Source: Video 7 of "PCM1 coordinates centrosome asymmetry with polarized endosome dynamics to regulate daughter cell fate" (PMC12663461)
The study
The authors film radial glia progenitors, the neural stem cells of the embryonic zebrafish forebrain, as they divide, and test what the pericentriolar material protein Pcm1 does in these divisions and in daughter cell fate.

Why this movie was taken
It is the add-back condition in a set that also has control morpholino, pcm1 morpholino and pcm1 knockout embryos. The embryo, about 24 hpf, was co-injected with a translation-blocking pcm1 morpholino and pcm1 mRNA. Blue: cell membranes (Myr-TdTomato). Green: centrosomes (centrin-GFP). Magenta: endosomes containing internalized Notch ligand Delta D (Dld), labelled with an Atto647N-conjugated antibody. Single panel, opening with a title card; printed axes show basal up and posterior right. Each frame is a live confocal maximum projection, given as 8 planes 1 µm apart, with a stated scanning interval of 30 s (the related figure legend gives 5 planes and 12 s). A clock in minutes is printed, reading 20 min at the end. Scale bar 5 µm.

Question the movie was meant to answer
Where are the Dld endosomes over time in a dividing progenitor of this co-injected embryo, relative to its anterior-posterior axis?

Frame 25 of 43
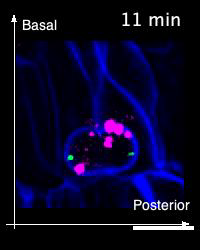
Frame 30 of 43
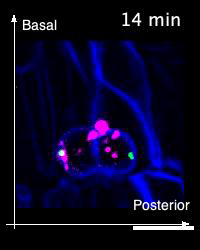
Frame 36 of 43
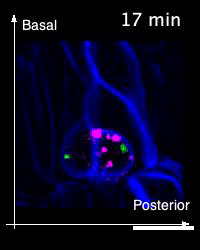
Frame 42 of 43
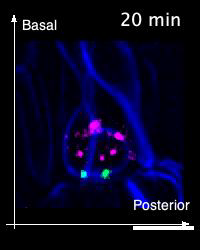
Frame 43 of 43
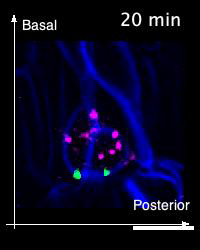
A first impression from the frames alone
Two Dld bodies, not one: the late 'largest cluster' may be an outside body, while the partition cluster really disappears. Seen: in frames 37-38 a weaker Dld body sits basal to the pair, clearly separate from the bright cluster at the basal end of the partition. In frame 39 both are absent. In frames 40-42 the bright body returns at about the outer body's position, with only faint signal where the partition cluster had been. My notes treated this as one cluster leaving and returning. Inference: the returning body is more likely the outer one (in a basal process or another cell), and the partition cluster has dispersed, moved or changed depth. This changes which Dld counts toward either daughter and could alter an anterior-posterior ratio measured from the projection.

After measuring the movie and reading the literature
Two ligand spots, ownership and one fate unresolved
Late in one zebrafish stem-cell division there are two bright clusters of Notch-ligand vesicles near the top of the new wall, both drop out for one frame, and although the one that returns is probably the outer one, nothing shows that it lies outside the dividing pair.

No single planes or faster frames exist here, so three things cannot be tested: identity across frame 39, which cell owns the basal body, and why both bodies drop out. What follows concerns one cell.

The anterior daughter becomes a basally tapering teardrop and the posterior one stays round and lower, leaving a notch above its roof. In 2 of 2 frames (37-38) two Dld bodies coexist: a bright cluster at the basal end of the partition and another 14-18 px (1.1-1.5 um) more basal, outside both outlines in projection. In frame 39 both vanish while the rest of the cell keeps its signal and the membrane does not shift. The reader's 'two, not one' is therefore right.

The reader's link is also the simplest by position. Across the gap the main body in frame 40 lies about 2 px from the outer body of frame 38, and a weaker peak lies about 4 px from the old partition cluster. Most endosomes move 3-6 px between frames by nearest neighbour, which argues against routine swapping and against my own earlier stronger doubt. But frames 41-42 gain mass and frame 42 sits on the corner, so the link is probable, not proved.

Two stronger parts fail or stay untested. First, the partition cluster does not cleanly disappear: reduced signal remains in 4 of 4 later frames, partly from the main body's edge. Second, 'outside' is not shown. Bright Dld appears elsewhere in the field in 0 of 40 frames, and Dld overhung the roof in 4 of 17 earlier frames. Both favour the dividing pair, though a process of one daughter remains possible. The authors concede 1-2 um travel between sequential channels, as large as the gap.

Elsewhere, cleft bodies are clear in 1 of 3 movies opened. The frame 39 loss is matched locally in 2 of 32 control and 1 of 33 morphant frames, 0 of 21 knockout; its total loss is not matched in control or morphant. I cannot call it routine.

Fig. 2a already prints frame 37 with both bodies, without comment. A rough ratio changes class with the outer body in 3 of 7 frames, all later than the scored telophase.

Verdict: two bodies are seen; the outer one probably returns; apparent outside position and vanish-and-return are best treated as projection and sampling effects, inferred rather than shown.

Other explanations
1) Outer body is in another cell and returns there, partition cluster lost (first reader's stronger form): about 15%. For: position and mass in frame 40. Against: 0 of 40 frames with bright Dld elsewhere in the field, earlier overhang, residual partition signal in 4 of 4 frames. Not excluded, because the field is small and display thresholds hide weak signal. The weaker form, a body in a basal process of one daughter, is compatible with the best explanation and not separable here.
2) Partition cluster moved basally and replaced the outer body: about 15%. For: mass in frames 41-42 near 160. Against: 14-18 px step exceeds usual displacements; peaks saturate near 255.
3) Partition cluster ran apically: about 10%. For: new body at (89,161) in frame 39 as the cluster goes. Against: step of about 24 px, mass 98 against 160, faint spot already at (98,164) in frame 38.
4) Global dimming or membrane drift: rejected (rest of cell unchanged, 0 px shift).

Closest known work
PMC12663461 (source, opened): nearest; prints both bodies in Fig. 2a and states the sampling limits. What is left beyond it: the unresolved identity and ownership of one body in one cell.
PMC7679139 (opened, passages): zebrafish retina, asymmetric inheritance of Sara endosomes and of the basal process; different tissue and marker, and the passages read do not place the endosomes at the process foot.
PMC11006876 (opened, passages): spinal-cord precursors, Sara endosome inheritance; bodies outside the outline not treated in passages read.
PMC5467175 (abstract only): fly central-spindle targeting and dispatch of Sara endosomes.
The earlier forebrain Dld paper was not reached (guessed id not in collection).

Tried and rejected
Global dimming and drift. One cluster throughout. My earlier claim that one-frame losses 'of similar size' occur in all three other movies is withdrawn: the local vanish-and-return score (127 here) is matched in 2 of 32 control frames and 1 of 33 MO frames, but 0 of 21 KO frames; total red falling to 0.55 or less of its neighbours occurs in 1 of 21 frames here, 0 of 32 control, 0 of 33 MO, 2 of 21 KO. So frame 39 is unusual in total, not locally unique. Mass matching as proof (saturated display). Ratio test from display values with a hand-set partition line: excluding the outer body against giving it to the posterior daughter changes class at 0.2 in 3 of 7 frames, 41-43 (0.15/0.34, 0.10/0.24, 0.11/0.22), and in 0 of 4 frames 37-40 (frame 39 has no outer body). These are after the scored telophase. Assigning all corner signal to one or other side moves frame 30 from -0.58 to 0.48, a larger ambiguity.

